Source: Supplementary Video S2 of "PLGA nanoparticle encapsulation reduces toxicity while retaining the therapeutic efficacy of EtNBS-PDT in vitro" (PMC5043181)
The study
The authors pack EtNBS, a fluorescent, light-activated drug (photosensitizer) for photodynamic therapy, inside PLGA polymer nanoparticles, and test how the particles behave in cultured human ovarian cancer cells (OVCAR5), both in flat monolayers and in 3D spheroids.

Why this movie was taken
It follows the particles in the 3D model. OVCAR5 spheroids grown for 10 days were incubated with the EtNBS-loaded nanoparticles (500 nM EtNBS equivalent) for 4.5 h, moved to fresh medium and imaged live by confocal microscopy (40x objective). The only signal is EtNBS fluorescence (excited at 635 nm, collected at 650-750 nm); there is no separate marker for cells, organelles or the polymer. The display appears to be a false-colour intensity scale running from black through red to yellow and white. The same 635 nm laser, scanned continuously over the field, both excites the fluorescence and can activate the drug. Single panel, 80 frames; the frame interval and scale are not stated for this movie, and no clock or scale bar is visible in the frames supplied.

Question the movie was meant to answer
How do the intensity and the distribution of the EtNBS signal in the spheroid behave under continued laser scanning?

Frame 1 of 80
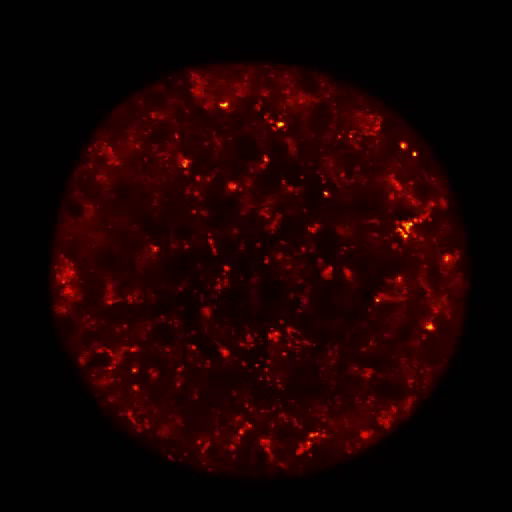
These OVCAR5 cells have spent ten days building a packed three-dimensional tumour nodule, and during 4.5 h of incubation they have taken up EtNBS delivered in PLGA particles. Cells generally internalise such particles by endocytosis and route them to acidic endosomes and lysosomes, and free EtNBS, a lipophilic cation, also localises to lysosomes in other cells [PMC9965410]. PLGA hydrolyses slowly, and drug crowded inside a particle can self-quench, so brightness reports how freely EtNBS fluoresces as well as how much is present. The scanning laser now both reads the drug and excites it to make reactive species, which could rupture vesicles and release EtNBS (redistribution, perhaps brightening) or simply bleach it.

At the start, EtNBS is held mostly in compartments: discrete puncta and irregular clusters stand out over a faint diffuse signal, and only a few reach the top of the scale. Some clusters curve around rounded dark areas, probably nuclei encircled by loaded vesicles. Puncta occur throughout this optical section, so drug has reached cells from the edge to the centre. The circular edge is probably the spheroid's own rim, since the companion monolayer movie shows no such circular border, although depth within the nodule is unknown. The dimmer centre need not hold less drug, because scattering makes the core of large EtNBS-loaded nodules look emptier than it is [PMC3158086]. Intact particles, particle aggregates and lysosomes holding released drug cannot yet be told apart.

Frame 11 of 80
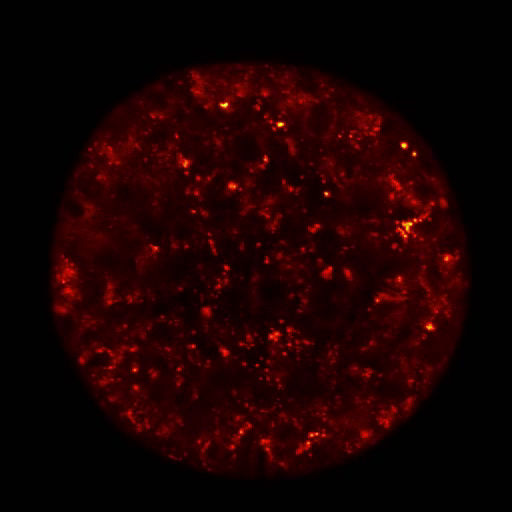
The spheroid's cells are still holding EtNBS in the same compartments, and the first scans have caused neither obvious bleaching nor wholesale release. Mean signal stays level, dipping by only 1–2%, until about frame 8 and then begins a small, unbroken rise that leaves it about 2% above the start. The brightest puncta and clusters keep their positions and shapes, and the rounded areas that are probably nuclei stay dark. If many vesicles had ruptured, puncta should have faded or blurred as drug spread into the surrounding cytoplasm and membranes, and that is not seen.

A few stores move before the haze does: the larger of two isolated spots near the rim and a spot nearer the centre each brighten by nearly a fifth. Early relief of self-quenching inside intact stores would explain this, although compression of the first frame may exaggerate it.

The puncta barely move relative to one another, so the loaded vesicles are either confined or sampled over too short a time to show transport. A lag followed by the first rise suggests that the light dose so far is only approaching whatever threshold large-scale redistribution needs.

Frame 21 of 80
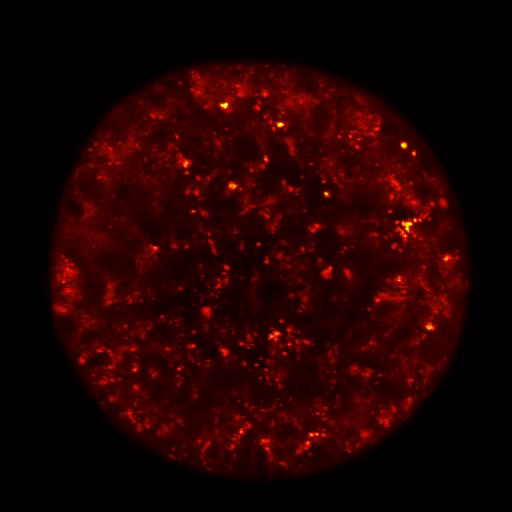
The cells now appear to be letting some EtNBS out of its compartments. The diffuse signal between puncta climbs gradually and at a quickening pace across this interval, and mean brightness rises by about a fifth. The absolute gain is largest in cells toward the edge of the field, so several rounded dark areas, probably nuclei, stand out more against brighter cytoplasm there, but the dim centre gains nearly the same proportion. The response therefore begins across the whole section.

The branched cluster holds its position and roughly its brightness, while several compact stores, including one in the central-upper region and one below the centre, brighten. The smaller of the two rim spots fades, and some small lower-left puncta soften into the haze. Stable positions argue against a large focus shift. Light-generated reactive species are probably making some vesicle membranes leaky, and drug that spreads onto other membranes escapes self-quenching, so the haze can grow without an equal loss from the stores. Slow release from the polymer independent of light could contribute, and without an unscanned control the two cannot be separated. Net bleaching is still not evident.

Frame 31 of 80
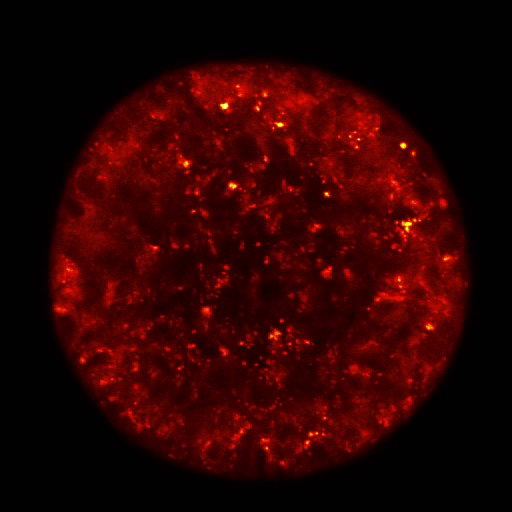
The cells keep moving EtNBS into a diffuse pool, and they do so unevenly. The haze rises steadily with no sudden burst, by about a third in cells toward the edge of the field and by about a quarter in the centre, which remains dimmer and more punctate. In two cells near the upper edge the glow fills the cell body and stops at a sharp border, so the released drug is probably still held largely within each cell, on its own internal membranes. Oval areas, probably nuclei, remain darker than the cytoplasm around them, though they too gain some signal, perhaps from cells above and below the section.

The stores are not simply emptying. The branched cluster and most of the brightest puncta persist, and a group of small puncta in one of those hazy cells brightens. In contrast, the smaller rim spot loses about a third of its height above background while its larger neighbour hardly changes, which points to local leakage or bleaching in one store. Haze and puncta rising together fits relief of self-quenching, with partial leakage, better than wholesale vesicle rupture. Cells may differ in drug load, oxygen or lysosomal fragility, though light scattering or depth could also explain the dim centre. Release still outpaces any bleaching.

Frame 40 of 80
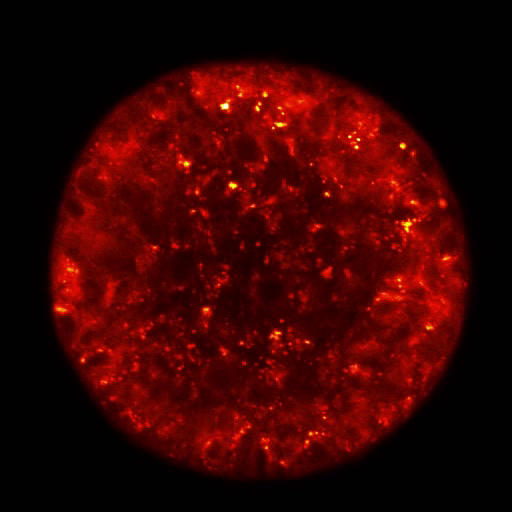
The cells keep enlarging the diffuse EtNBS pool, and individual stores are now diverging. This is the fastest steady stretch so far: haze climbs by a little over a quarter in the outer cells, including the sharply bordered pair near the upper edge, while dark, probably nuclear, ovals keep their contrast. That pattern suits a lipophilic cation settling on cytoplasmic membranes rather than concentrating in nuclei.

In one of those cells, the small puncta noted at frame 31 brighten steadily without moving, and neighbouring puncta in the upper region also gain signal. The branched cluster roughly holds. The smaller rim spot fades further, and the larger one beside it starts to lose contrast against its surroundings. Stationary puncta that brighten while the surrounding haze rises probably contain drug coming out of self-quenching as particles or crowded vesicles loosen; re-uptake of released drug by surviving acidic vesicles could add to this. The fading spots may be leaking or bleaching.

The central cells remain dimmer and more punctate, but their haze also rises, by almost a fifth, so the response is slower there rather than absent. There is no sudden release. Part of the extra crispness at frame 40 may be compression.

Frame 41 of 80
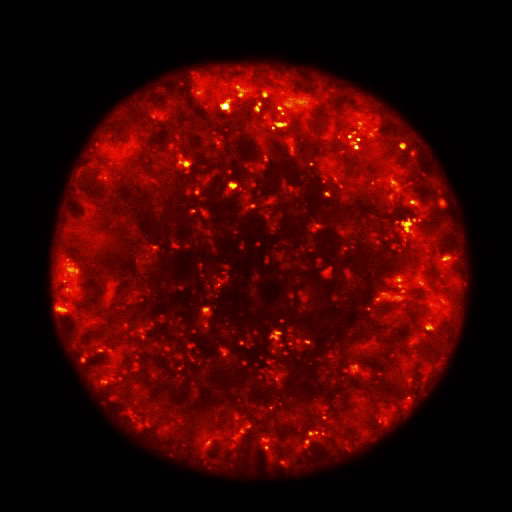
The spheroid's EtNBS signal jumps at this single step: mean brightness rises by about 11%, four to five times the gain of an ordinary frame just before it, and then is level in the next frame. Haze rises in every zone, by about 9% in the centre and 11–13% farther out, while the brightest stores gain little. Over the preceding few frames, too, weak signal gained proportionally more than bright stores.

A sudden cellular burst is an unlikely cause. All cells change together, the branched cluster and the small puncta in the hazy upper cell stay in place, and no halo spreads from any of them. The step falls exactly at the movie's midpoint, so two recordings may have been joined, with several frames' worth of slow redistribution, lit or unlit, passing between them; a change in laser or detector setting could also contribute. The larger rim spot dims slightly against the general rise, which a uniform increase in sensitivity alone would not produce. The jump therefore should not be read as a release event, nor this one frame as an ordinary interval.

The probable nuclei remain darker than cytoplasm, and the central cells remain dimmer and more punctate.

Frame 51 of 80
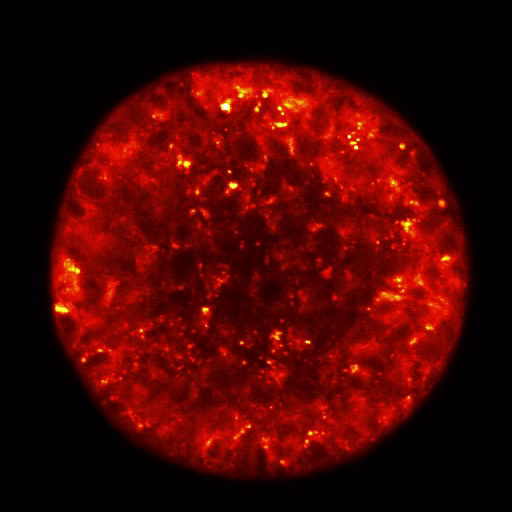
The outer cells are still converting stored EtNBS into a brighter, more widely spread pool, gradually and without a burst, though more slowly than in the thirties. The absolute gain is strongest in the hazy cells near the upper edge and along both flanks, where patches and short streaks beside the dark, probably nuclear, ovals brighten across the interval. These patches probably mark membrane-rich cytoplasm where released drug binds and fluoresces with less quenching. In liver cancer cells, illuminated EtNBS moves from lysosomes to mitochondria [PMC9965410], but without an organelle marker here, mitochondria, ER and surviving lysosomes remain equally open.

Individual stores diverge further, with about as many gaining contrast against their surroundings as losing it. Clusters at the left flank intensify, and a faint punctum beside a bright central-upper one nearly doubles in brightness, whereas the larger rim spot and a spot nearer the centre dim, reviving the leakage or bleaching idea. Puncta in the hazy upper-right cell shift slightly relative to one another, so some vesicles probably remain mobile. Central cells stay dimmer but gain haze in nearly the same proportion as the outer cells, by about 13%, and net loss to bleaching is still not evident.

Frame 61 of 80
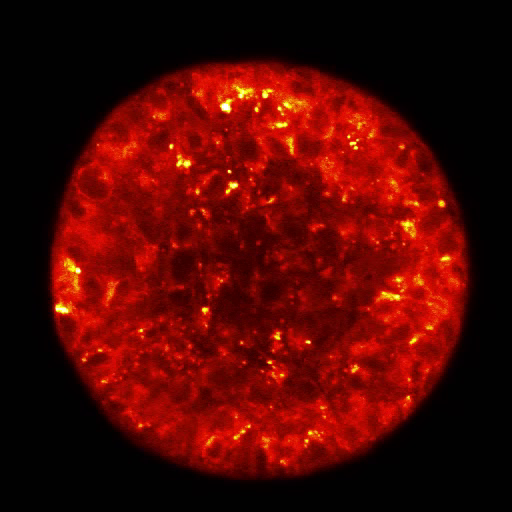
Cells across the section continue to shift EtNBS into a spread-out, brightly fluorescing pool, and some small stores now seem to be giving way to it. The haze climbs gradually along both flanks and the lower edge by about an eighth, and the central cells gain slightly more in proportion, about a sixth, so they are starting to catch up. Stores that lose contrast against their surroundings outnumber those that gain it, including some small puncta in the lower-left and one in the upper-right cell. Partial leakage from those vesicles explains this better than dequenching alone, although rising background also lowers their contrast. A dark oval on the left flank, probably a nucleus, has a nearly continuous thin rim that brightens in step with the surrounding haze instead of standing out more. The rim has been there since the early frames, so it is better read as perinuclear membrane or cytoplasm that was already labelled than as a new binding site.

Larger stores do not empty: the left-flank clusters, right-flank streaks and the paired central-upper puncta brighten in place, and a compact cluster below the centre becomes conspicuous, probably through relief of self-quenching or drug recapture. One spot near the upper-right rim fades while another farther down brightens, so local leakage or bleaching is more plausible than uniform bleaching. A patch in the dim centre also fades, but overall signal still rises.

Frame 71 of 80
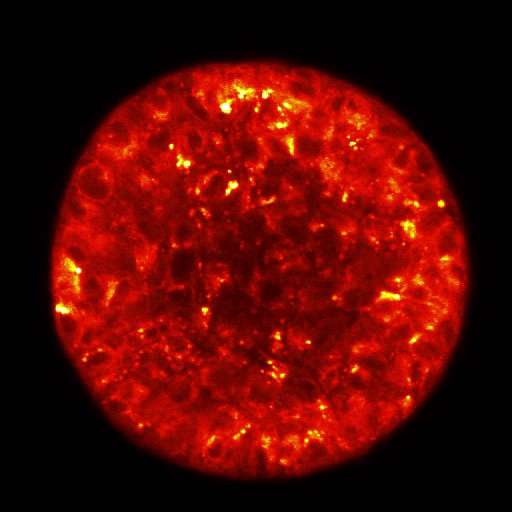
The cells keep adding to the diffuse EtNBS pool, now in smaller increments at the outside: the outer cells gain about 7% over ten frames while the central cells gain about 13% at an undiminished pace. Haze rises along the lower edge and around the upper hazy cells. In the upper-right cell, the patch beside the puncta becomes smoother, and one of its puncta fades while the others dim only slightly. That favours partial vesicle leakage with rebinding to nearby membranes in this cell.

Elsewhere the stores are not generally dissolving, since about twice as many gain contrast against their surroundings as lose it. The main right-flank streak and the lower-central cluster brighten, while of the paired central-upper puncta the larger gains and the smaller begins to fade. Stores that gain probably contain more drug, still emerging from quenching, or recapture some that is released. The spot near the upper-right rim keeps fading, whereas the one below it brightens, so loss remains local.

Probable nuclei stay darker than their surroundings but gain signal too, either out-of-focus haze or a little drug entering them. Cells keep their outlines without visible blebbing, so redistribution has not yet brought overt structural collapse; viability itself is not reported. Net bleaching still does not dominate.

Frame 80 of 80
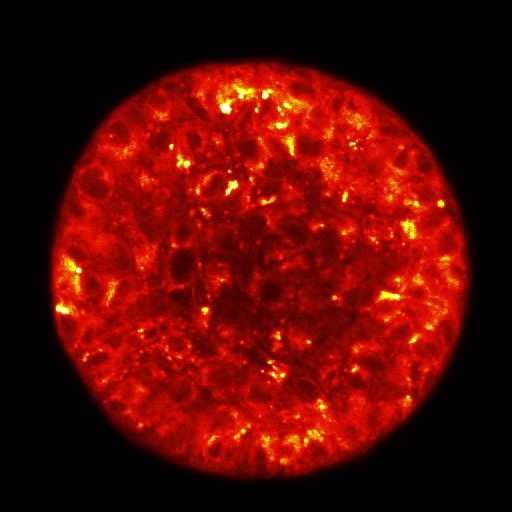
The outer cells are slowing but have not reached a plateau, and the central cells are still gaining EtNBS signal at a steady rate. Over these nine frames the outer cells rise by about 4%, at roughly a third of their fastest pace, while the central cells rise by about 10% with no sign of levelling. The centre therefore lags the rim instead of failing to respond; later local release, drug spreading inward or stray haze from brightening cells above and below could each produce that.

Along the lower edge, patches beside the puncta brighten and broaden while keeping their grain, which suggests more drug fluorescing on nearby membranes without loss of the stores. Probable nuclei remain darker than cytoplasm, though brighter than before, and rims such as that of the oval near the paired central-upper puncta brighten with the general haze. The larger stores persist, the main puncta in the upper-right cell remain discrete, and the fading rim spot levels off.

Across the movie, EtNBS becomes brighter and more widely spread instead of bleaching away, consistent with gradual dequenching and incomplete release from vesicles or particles. Light-induced vesicle damage is a plausible driver, but without an unscanned control, slow polymer release remains possible, and cell death is not shown.

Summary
OVCAR5 cells in a ten-day spheroid start with EtNBS held mostly in puncta and clusters, probably endolysosomes, intact particles or aggregates, over a faint haze. Frame intervals are unknown, so times are frame numbers. Signal is level until about frame 8, then rises at a quickening pace, fastest around frames 31–40. By frame 41 a diffuse pool fills much of the outer cells' cytoplasm. The 11% jump from frame 40 to 41 is probably a break in the recording or a setting change, not a release event. Afterwards the outer cells slow, to about a third of their peak pace by frames 71–80, while the central cells keep rising steadily to the end. Mean displayed brightness finishes about 3.5 times its start, including that jump. Some stores persist or brighten and others fade.

The likely mechanism is that drug leaves crowded stores, loses self-quenching and binds cytoplasmic membranes. Laser-excited EtNBS may drive this: in other cells light damages lysosomes and sends EtNBS to mitochondria, although EtNBS also damaged lysosomes over 24 h in the dark [PMC9965410]. A lag and then acceleration once scanning starts, after hours of retention, favours light, but slow polymer release could contribute.

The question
EtNBS signal rises strongly under continued scanning and shifts from sparse puncta to widespread cytoplasmic fluorescence with retained bright foci. Frames 1–11 show the punctate state and lag, frame 21 the early rise, frame 41 the established diffuse pool, and frames 61 and 80 a slowing but unfinished rise. Some spots fade, so local bleaching or leakage may occur, but net bleaching does not dominate.

The movie answers the descriptive question clearly within this optical section. The companion monolayer movie, also scanned, shows the same slow start, rise and spread. The cause is answered only partly: neither movie has an unscanned control, so light-triggered release cannot be separated from time-dependent release, and without markers neither the source nor the destination compartments are identified. It does not show cell death.

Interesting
1. Central cells stay dimmer but brighten about as much in proportion (3.3-fold, against 3.1 to 4.0-fold farther out), reaching half their rise at frames 46–48 instead of 41. Less oxygen or sturdier lysosomes could delay them, but out-of-focus haze could mimic a delay, and scattering makes cores of large EtNBS-loaded nodules look dim even though drug concentrates there [PMC3158086]. Confidence: high in the pattern, low in the cause. Test with z-stacks, cryosections, a uniform dye reference and an oxygen probe.

2. Neighbouring stores follow different courses: upper-right puncta brighten until about frame 51, then some dim while staying discrete; the smaller of two rim spots fades from about frame 9, and its larger neighbour brightens early and fades after about frame 40; left-flank clusters intensify. This may reflect vesicles dequenching and rupturing at different thresholds. Confidence: moderate; movement out of focus could mimic fading. Test with lifetime imaging, labelled polymer and a galectin reporter of lysosomal damage.

3. Probable nuclei stay darker than cytoplasm but brighten severalfold, as nuclei also do in the monolayer movie. Stray haze or some nuclear entry could explain this. At least one nuclear rim is present from early frames and brightens with the haze, so rims need not mark a new destination. Confidence: high for lower nuclear signal, low for true exclusion and for the compartment. Test with nuclear, ER and mitochondrial markers, and add a viability dye.

